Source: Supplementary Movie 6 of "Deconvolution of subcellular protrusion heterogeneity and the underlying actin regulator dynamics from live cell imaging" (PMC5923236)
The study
The authors film the edges of migrating PtK1 epithelial cells, measure edge velocity in small windows (initially about 500 by 500 nm) along the boundary, and use unsupervised clustering to sort stretches of protrusion by how their velocity changes over time. They then ask how actin regulators relate to each class.

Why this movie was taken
It belongs to a drug series (DMSO, 50 nM and 100 nM cytochalasin D). Low doses were used to displace VASP from the barbed ends of actin filaments. This cell received 100 nM, with drug added half an hour before imaging. Grey is CellMask Deep Red, a plasma membrane stain. Coloured outlines are computed overlays marking edge windows by assigned protrusion class: blue, Cluster I; cyan, II-1; yellow, II-2; red, II-3; magenta, III. Single panel, spinning disk confocal, one frame every 5 s, printed clock 0 to 995 s. Scale bar 20 µm.

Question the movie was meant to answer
How does the cell edge move under this treatment, and which protrusion classes appear, where and when?

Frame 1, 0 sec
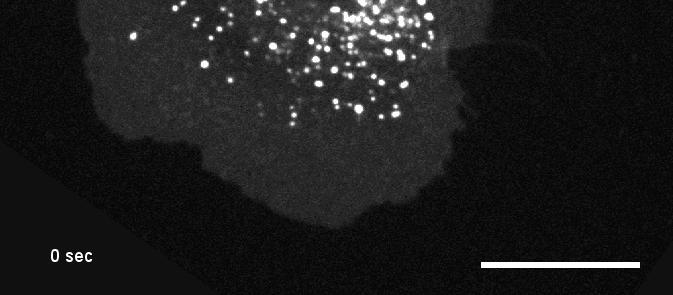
A PtK1 epithelial cell is spreading a thin, flat lamella away from its vesicle-rich interior, and the free margin of that sheet is the working part of the system. There, Arp2/3 normally nucleates branched actin whose growing barbed ends push the membrane outward. VASP helps those ends keep elongating, while capping, membrane tension and myosin-driven retrograde flow oppose advance, so neighbouring stretches of edge can protrude, stall or retract independently. Cytochalasin D binds barbed ends; at this low dose it should displace VASP without dismantling the whole network. The experiment therefore asks which protrusion patterns survive, especially the accelerating ones (Cluster III) that the study links to VASP.

After half an hour in drug, the cell still holds a broad, spread lamella, so the dose has not collapsed its architecture. Its margin is uneven, with shallow lobes and a notch between two broader fronts, and thin processes extend from one flank, probably retraction fibres left by earlier withdrawal. The bright puncta are probably endosomes that have internalised CellMask; they crowd the interior and are scarce in the outer lamella. The stain shows membrane, not actin or VASP, and no windows are classified yet, so one frame cannot tell which stretches are advancing.

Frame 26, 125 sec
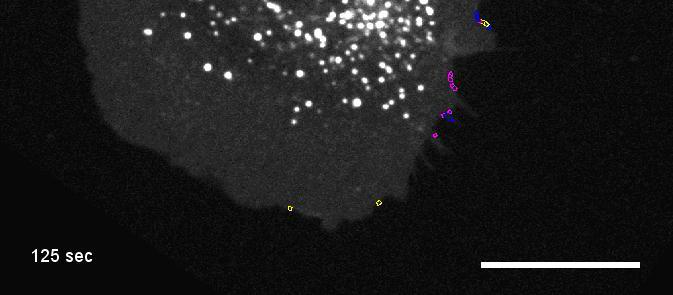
The cell is redistributing its protrusion: one flank withdraws while the notch between the two broad fronts fills in. The notch's membrane advances about 3 µm, mostly within the first minute, so barbed-end growth still drives the edge in drug; from about 85 s this newly smooth margin is shallowly scalloped. The flank retreats by up to 4 µm, leaving thin strands behind. These support the earlier reading of retraction fibres, membrane probably held by adhesions while myosin pull and retrograde flow outpace assembly.

The first classified edge lies on the neighbouring lobe, where II-2 appears at 65 s and Cluster III at 80 s, joined by Cluster I, as the lobe's corner gains 1 to 1.5 µm. The upper part of the flank follows: a lone Cluster III window at 105 s becomes several by 125 s, near retraction fibres and with some Cluster I beside them. Two II-2 windows appear at the lower front. Accelerating protrusion therefore survives here, perhaps through residual VASP or other elongators. Labels describe whole velocity histories, and the filling notch went unmarked, so unmarked edge is not necessarily idle.

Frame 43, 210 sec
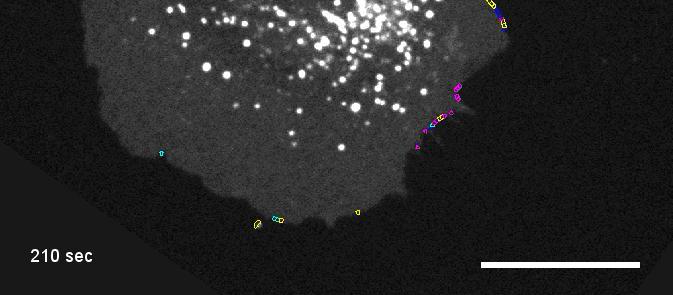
The cell keeps protruding from its small lobe and the adjoining recess, while the flank recruits new edge into protrusion with little net gain. The lobe's outer edge moves out by roughly 2 to 3 µm, carrying mainly Clusters I and II-2. Its tip nearly stops after about 155 s, but the membrane on its lower side then spreads and turns the step into a slope. Growth has probably shifted sideways, as a branched network can when a tip meets more load or fewer free barbed ends.

On the flank, Cluster III persists and its lowest window lies farther down by 210 s, joined by II-1 and II-2. Its upper stretch has gained only about 1 µm, while the lowest flank still recedes, so survival of the class does not yet show normal acceleration or VASP retention.

The lower-left margin, almost smooth at 145 s, scallops again from about 165 s, suggesting repeated patchy assembly and local pull-back. The study's DMSO cell scallops too, and more deeply, so the pattern need not be a drug effect.

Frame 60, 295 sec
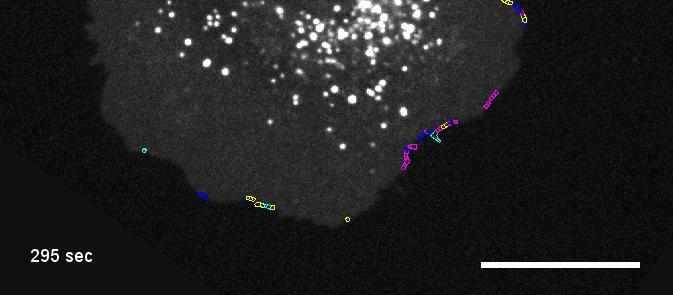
The cell now puts its strongest growth into the recess between lobe and flank, where the membrane carrying Cluster III advances about 4 µm in 85 s, somewhat faster after 240 s. Unlike the flank's earlier 1 µm gain, this is substantial protrusion, so actin barbed ends there remain productive in 100 nM drug. Whether VASP, formins or uncapped ends elongate them cannot be told from a membrane stain. The lobe also moves out by roughly 2 µm, so its earlier stall was temporary.

On the lower flank, Cluster III spreads from one window to several by 250 s with almost no net gain, probably renewed assembly just balancing pull-back. Below it, the corner withdraws, rounding the front.

Along the lower front, the scallops largely smooth out by 265 s, so the patchiness was transient. A stretch beside new Cluster I windows advances while neighbouring II-1 and II-2 edge retreats 1 to 2 µm, showing that control stays local. The opposite margin turns ragged and recedes slightly.

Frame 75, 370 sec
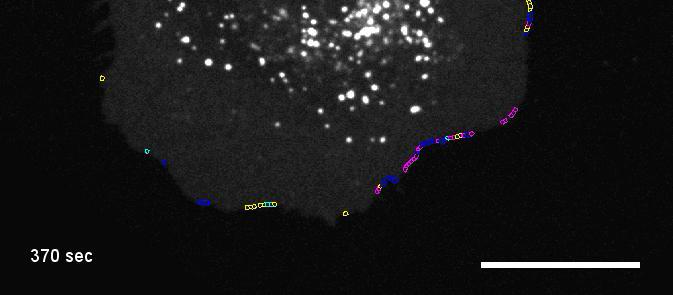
The cell turns its hesitant flank into real protrusion while the neighbouring recess keeps growing. The recess gains about another 3 µm at its Cluster III windows, and the lobe about 1 µm, so their margins join into one broad front. The flank's upper and middle stretches, labelled III and I with some II-2, now advance 1.5 to 2 µm; assembly there has apparently overtaken pull-back. This membrane also engulfs the base of a strand, so the elongated II-1 window beside it probably followed a retraction fibre rather than advancing lamella.

New Cluster III and II-2 windows (310 s), then Cluster I (320 s), appear farther down the flank but make no clear headway. Activity therefore spreads along the edge, perhaps through lateral branching or signalling, before all of it yields displacement.

Across the lower front, the Cluster I and II-1/II-2 stretches also protrude, by 1 to 1.5 µm, so the edge that had been slipping back recovers. Around the lower tip, membrane recedes by about 1 µm, leaving a point that is probably adhesion-held. The opposite margin withdraws 2 to 3 µm between persistent strands, although a II-2 window below it advances about 1 µm.

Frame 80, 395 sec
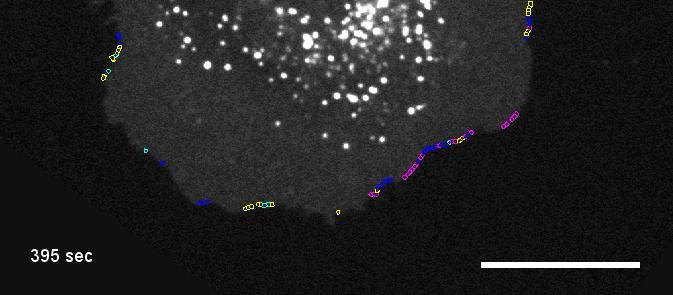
The cell is shifting its balance along the margin: the flank keeps protruding, the recess slows, and the opposite margin gains its first windows while still withdrawing. The flank's middle stretch, carrying Clusters III and I, gains roughly 0.5 to 0.9 µm in 25 s, at least its earlier pace. The recess's Cluster III membrane adds only about 0.4 µm, roughly half its earlier rate, perhaps because tension or capping is catching up with assembly.

On the opposite margin, II-2 appears among the withdrawn edge at 380 s, followed by II-1 and, by about 390 s, Cluster I. The edge there still slips inward by 0.5 to 1 µm, so these windows do not yet mark recovery; they may flag assembly restarting beneath continued pull-back, in Clusters I and II rather than the accelerating Cluster III. The lower flank and lower front nearly hold position, slipping back 0.5 µm or less around the tip.

Inside, one vesicle jumps about 1 µm toward the margin near 380 s while its neighbours stay put. That suggests motor-driven transport rather than bulk flow of the lamella.

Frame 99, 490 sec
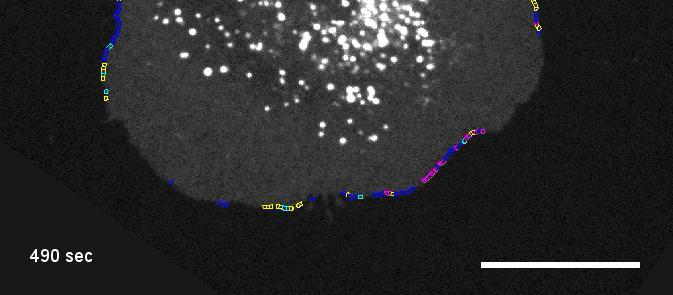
The cell moves its leading protrusion from the recess to the flank, which advances about 2 µm before slowing after roughly 460 s. Cluster III and I stretches lead, and the lower flank, which had made no headway, now catches up, filling the step into a smoother front. Barbed-end growth there has apparently overtaken pull-back along a longer length of edge, so accelerating-class protrusion remains productive in drug; which elongator drives it is still unknown.

The recess loses its Cluster III windows by 440 s as its membrane stalls and locally slips back, while the unmarked lobe edge above it gains about 1.5 µm, also mainly by 460 s. This argues for local control rather than a uniform drug arrest.

The lower tip makes the interval's largest retreat: its membrane withdraws about 3 µm and leaves several strands, supporting the adhesion-held interpretation. Cluster I and II-1 edge appears beside them. The opposite margin, now extensively Cluster I, fills the lower part of its notch by about 1 µm, mostly after 460 s, while its uppermost stretch first slips back almost another micrometre. Recovery there is only beginning.

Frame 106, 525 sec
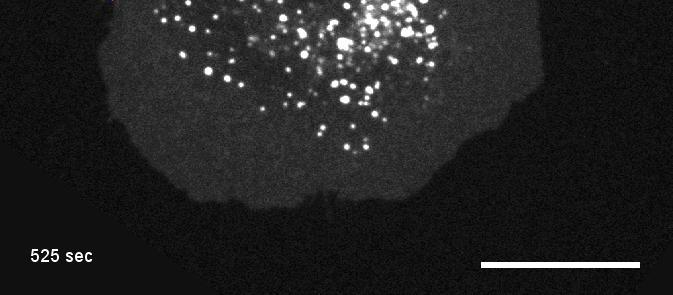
The cell is now mostly consolidating its front, with small local adjustments. The flank's lower Cluster III stretch gains only about 0.5 µm by 520 s, continuing the slowdown, so assembly there now barely exceeds opposing retrograde flow, tension or capping. The recess withdraws by about 0.6 µm and loses its uppermost Cluster III window by 515 s, while the adjacent lobe's lower corner extends modestly.

The opposite margin protrudes about 1 µm along its upper Cluster I stretch, smoothing out its notch, as the II-2/II-1 edge below slips slightly inward. At the lower tip, Cluster I windows appear between the strands by 510-515 s, with little net gain.

All labels vanish together at 525 s without any matching edge retraction, so this reflects the analysis, not a drug arrest. One vesicle moves about 1 µm marginward at 510-515 s while neighbours stay put, again suggesting motor transport.

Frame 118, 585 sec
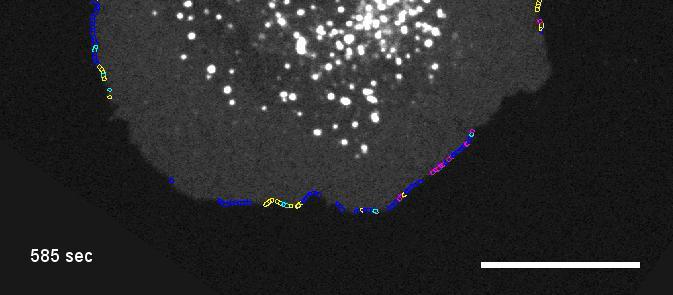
The cell moves its protrusion away from the recess and flank, mainly to the opposite margin and the lower front. On the opposite margin, the upper Cluster I stretch advances up to about 2 µm, nearly erasing its notch. The lower front on the flank side of the tip, mostly Cluster I, gains about 1.2 µm, chiefly after 545 s. Assembly in 100 nM drug therefore still outpaces pull-back over sustained stretches.

The flank's Cluster III stretch has stalled and slips slightly inward, while the recess withdraws by about 1.5 µm as the lobe's unmarked corner pushes out about 1 µm. Adhesion strength, tension or capping probably differs between these neighbours. Across the tip, II-2/II-1 edge retreats about 0.7 µm.

Labels are back at 530 s, a single frame after they vanished, in nearly the same arrangement and then hardly change, confirming that their loss was analytical. With Cluster I now outrunning Cluster III, class does not report momentary speed or reveal which elongator is at work.

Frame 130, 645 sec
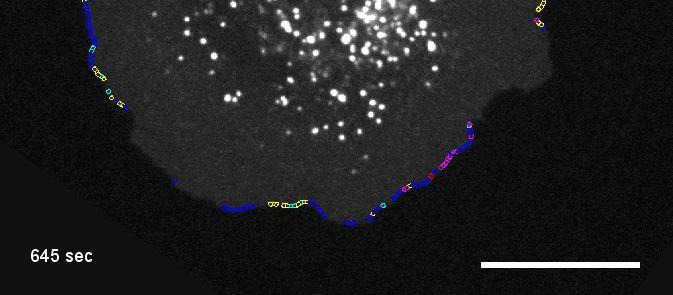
The cell now pushes its lower tip outward and fills the notch beside it while the recess caves in, so protrusion has moved further from the earlier leading sites. The tip, carrying Cluster I, advances steadily by about 1.5 µm. Its neighbouring notch, also Cluster I, gains up to 2 µm, swallowing edge that strands had marked as withdrawn. Assembly is therefore probably restarting on adhesions left in place. The II-2/II-1 edge next to it mostly holds, and the tip's flank side slips back slightly.

The recess deepens by a further 1.3 µm or so, becoming concave by about 625 s, while the lobe stays put. Adhesion probably anchors the lobe as myosin pull or retrograde flow wins between it and the flank. On the flank, a II-3 window joins Cluster III from 595 s, with little net movement.

The opposite margin's upper Cluster I stretch gains about 1 µm. Below it, edge withdraws and a strand disappears; II-2 and Cluster I windows appear there only at 645 s, before any visible recovery.

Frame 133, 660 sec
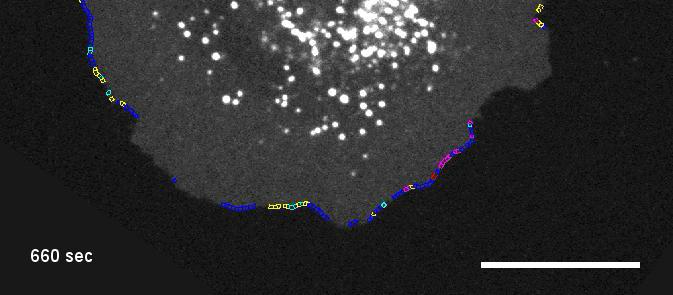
The cell mostly holds its margin over these 15 s, continuing the earlier pattern at small amplitude. The lower tip and the Cluster I stretch on its notch side creep out by roughly 0.5 µm, so assembly there still slightly outpaces pull-back. The flank's Cluster III and II-3 membrane gains nothing clear, and the concave recess neither refills nor deepens much.

On the opposite margin, Cluster I labels extend into the withdrawn corner by 660 s, but its membrane slips inward by about 0.5 µm at most. The new label does not yet mean recovery.

Inside, one vesicle travels about 1 µm sideways in successive steps past nearly stationary neighbours, probably motor-driven. A nearby elongated spot resolves into two, either by fission or because two touching endosomes separated. The brighter stain is probably an intensity or display change, since the background brightens too, and should not be read as membrane uptake.

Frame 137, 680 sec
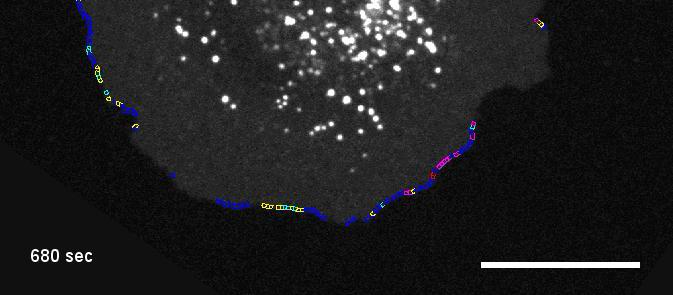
The cell continues to rebuild the notch beside its lower tip while most of the margin holds. The II-2/II-1 edge at the notch advances steadily by up to about 0.8 µm, flattening the step, so barbed-end growth in drug now wins on a stretch that was recently retreating or stalled. The tip itself stops gaining, and the Cluster I edge farther along slips inward slightly. Assembly has probably spread sideways from the tip, although easing tension could give the same result.

The flank, still labelled Cluster III and II-3, shows no clear advance, and the recess stays open. On the opposite margin, a II-2 window joins the withdrawn corner by 675 s, again without recovery.

Inside, a vesicle moves roughly 2 µm marginward, fastest between 665 and 670 s, and ends in a row with three others. This fits motor transport, perhaps kinesin-driven along a shared microtubule, but no track is labelled. The stain dims again, supporting the earlier view that its brightening was not uptake.

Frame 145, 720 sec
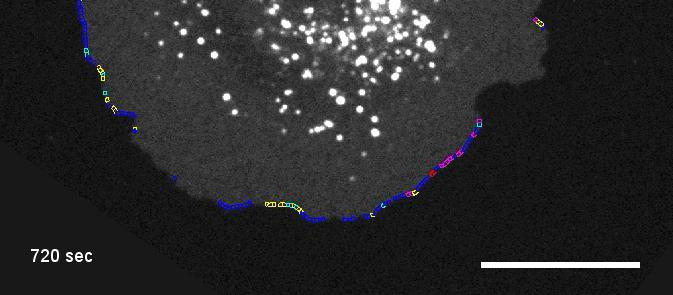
The cell spreads protrusion sideways from its lower tip and restarts the upper flank. Beside the tip, the Cluster I edge pushes out by about 0.9 µm, mostly by 705 s, while the tip slips back about 0.4 µm and the adjoining II-2 edge stops gaining. That supports sideways spread of assembly over general easing of tension, though local load differences remain possible.

The flank's upper end, carrying III, II-1 and I, advances about 0.8 µm as it straightens, but the recess and lobe corner above withdraw by up to about 0.7 µm. On the opposite margin, upper Cluster I gains up to 0.8 µm, II-2 below retreats slightly, and the withdrawn corner finally begins to fill.

Inside, one vesicle travels about 3 µm sideways in 20 s and joins a row of neighbours, and a line of three spots becomes two, the outer one brighter. Motors probably bring these endosomes together; tethering, overlap or fusion cannot be separated here.

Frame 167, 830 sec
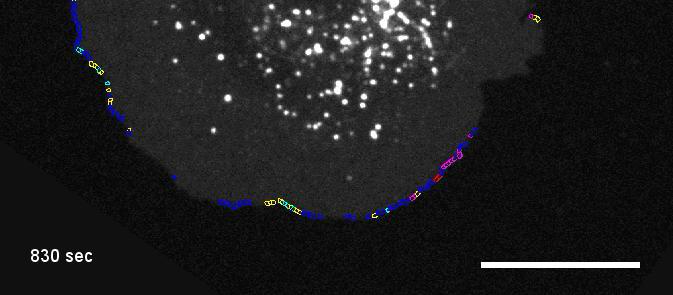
The cell now recovers along both sides: the withdrawn corner of the opposite margin fills by over 1 µm, mainly by about 775 s. Cluster I edge above it gains roughly 0.9 µm, then slows after 795 s, so the late Cluster I and II-2 labels there did precede real recovery.

The flank does not advance smoothly. By 755 s, dents and bulges form where Cluster III/II-3 meets Cluster I. The dents fill by about 795 s, leaving the II-3 stretch up to 1 µm farther out. Assembly and pull-back probably alternate out of step along this edge, and growth in drug overtakes within a minute. The recess base also protrudes almost 1 µm, mostly after 795 s, despite losing its labels by 830 s, while the lobe's lower corner withdraws 1–2 µm. The lower tip slips slightly.

Two endosomes touch by 755 s but are still distinct at 830 s, arguing for tethering or a shared track over fusion. Vesicles in radial files fit transport along microtubules.

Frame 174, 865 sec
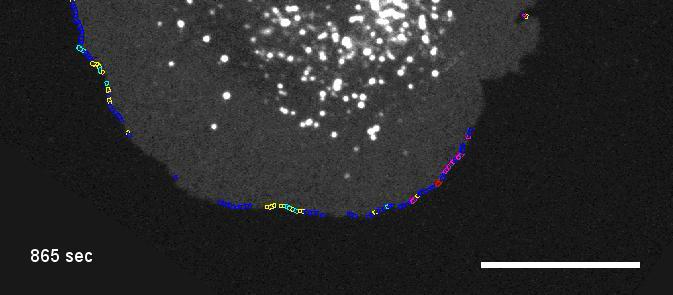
The cell keeps trading small gains and losses along its margin, still driving local protrusion under 100 nM drug. The shallow dent carrying II-2 and II-1 on the lower front moves out by about 0.5 to 0.8 µm, mainly after 850 s, and comes nearly level with the Cluster I edge beside it. On the flank, the dent beside the Cluster III bulge remains through 840 s, then fills, leaving a straighter edge by 865 s, which again suggests assembly overtaking pull-back within tens of seconds. The flank's upper end slips back about 0.5 µm.

The lobe, by contrast, withdraws: a cleft bearing Cluster III and II-2 deepens by roughly 1 µm, mostly after 850 s, and its lower corner recedes too. Its adhesion is probably weakening locally. The opposite margin essentially holds.

Inside, a faint endosome moves about 2 µm marginward between 835 and 850 s and then stops, consistent with an episode of motor transport. The clustered bright endosomes nearby resolve into three touching spots, further favouring tethering over fusion.

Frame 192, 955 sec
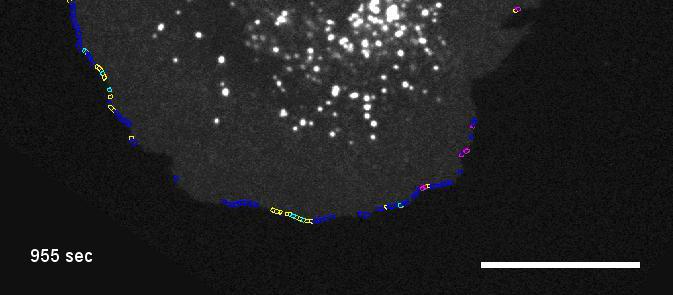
The cell loses its lobe's hold while its flank and lower front push out, so assembly in 100 nM drug still wins in places. The lobe withdraws by up to about 3 µm along its lower side as its cleft deepens, leaving a pointed tip. This supports the earlier idea of weakening adhesion, with remaining anchorage probably at that point. The recess base also retreats about 1 µm.

On the flank, the II-3 stretch and neighbouring Cluster I edge advance roughly 1.5 µm by 925 s, then stall. Edge on either side slips inward, turning the front into a corner. Cluster III windows thin out after 910 s and II-3 is gone by 955 s. The lower front's II-2/II-1 stretch gains about 1 µm, also mainly by 925 s, while a new notch over 1 µm deep opens below the opposite margin's recently filled corner; that recovery was local.

Inside, the clustered endosomes repeatedly touch and separate, joining a radial file of about six. That argues against stable fusion and fits motors moving them along a shared microtubule.

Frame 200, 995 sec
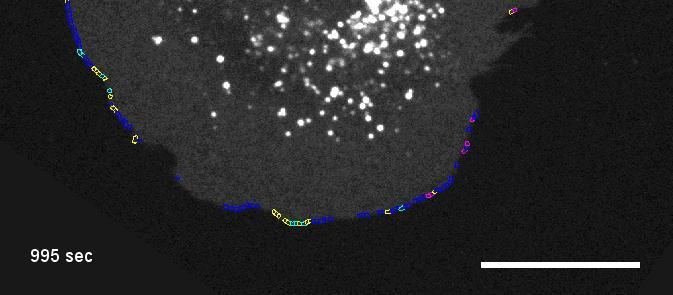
The cell ends the movie still redistributing protrusion, with barbed-end growth winning in short, separate stretches. On the flank, the concave step around a Cluster III/II-2 junction moves out by about 1 µm and fills, while the neighbouring corner slips inward by more than 0.5 µm, smoothing the front. The lower front's II-2/II-1 stretch gains up to 1 µm, mainly by 970 s, and rounds into a bulge. The upper opposite margin advances about 0.6 µm, but the notch below it widens as its edge withdraws nearly another 1 µm.

The lobe keeps withdrawing, its underside now ragged with short strands, which supports failing adhesion with a few points still anchored.

Inside, clustered endosomes touch again and partly separate by 995 s, again favouring tethering or shared tracks over fusion.

Across the movie, then, 100 nM drug leaves local protrusion active, including sparse Cluster III. That fits work across many PtK1 cells, where 50 and 100 nM cytochalasin D lowered the share of accelerating protrusions without being reported to abolish them (PMC11538677), and melanoma cells lacking all Ena/VASP, whose lamellipodia protruded about 35% more slowly (PMC7239657). Whether VASP was displaced in this cell would need a VASP label.

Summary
The PtK1 cell's edge moves according to a local contest: actin assembly at barbed ends pushes the membrane out, while retrograde flow, myosin pull, tension and capping oppose it, and adhesions set where withdrawn membrane stays anchored. These forces are inferred, since only membrane is stained. In 100 nM cytochalasin D the cell kept its broad lamella and moved protrusion from site to site; the area in view grew by about 12% by 645 s and ended about 9% above its start. By 125 s the flank had withdrawn up to 4 µm, leaving strands. The recess beside the lobe then advanced about 4 µm from 210 to 295 s and kept growing, more slowly, to about 440 s. The flank took over until about 510 s, regaining its lost ground in later bursts. The opposite margin withdrew until about 450 s, then recovered and ended beyond its starting position along its upper stretch. The lower tip withdrew about 3 µm by 490 s and, with its notch, refilled from about 545 to 680 s. The recess gave way from about 500 s. The lobe held until about 650 s, then lost its lower corner and withdrew faster from about 830 s, with a ragged underside by 995 s.

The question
The edge protrudes, stalls and retracts in neighbouring stretches over tens of seconds to minutes, so this dose does not stop protrusion (370, 585, 720 and 995 s). All five classes appear. Cluster I is the most widespread later. II-1 and II-2 recur along the lower front and opposite margin, II-3 is confined to the flank (595 to 945 s), and Cluster III starts on the lobe at 80 s, spreads to flank and recess from 105 s, and thins along the flank after about 910 s. Cluster III windows could stall while Cluster I advanced (585 s), so a label does not report momentary speed. Unmarked edge also moves.

Against the study's single DMSO cell, this edge sweeps roughly half the area per length and time (about 0.3 against 0.6 µm per minute, for advance and for retreat), with the 50 nM cell between. Cluster I takes more of the overlay here (about 70% against 55%) and II-1 and II-3 much less, but the Cluster III share is alike (about 15%), so this pair of cells does not show loss of acceleration. Across many cells, 50 and 100 nM cytochalasin D did lower the accelerating share and raise the steady one (PMC11538677). VASP displacement itself needs labelled VASP.

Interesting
Withdrawal reaches the recess before the lobe. Both advance together until about 450 s; the recess then retreats while the lobe still creeps out until about 650 s, and the lobe follows. They do not trade off consistently: over 40 s steps their speeds correlate positively (about 0.5). Loss of adhesion may spread from recess to lobe, which is a guess; paxillin with traction imaging would test it.

Lower-tip protrusion refills membrane where strands marked earlier withdrawal (545–645 s). Adhesions left behind may guide renewed assembly. The spatial overlap is clear, but the mechanism is a guess. Imaging paxillin with actin, then cutting strands by laser, would show whether protrusion needs them.

Bright puncta, probably endosomes, make 1–3 µm runs past stationary neighbours, gather in radial files and repeatedly touch and separate (755–995 s). The runs make motor transport likely; tethering or shared microtubules are less certain, and overlap in projection is possible. Rab5 or Rab7 with labelled microtubules, a content-mixing assay and brief nocodazole would separate these, including any effect of the drug on transport.

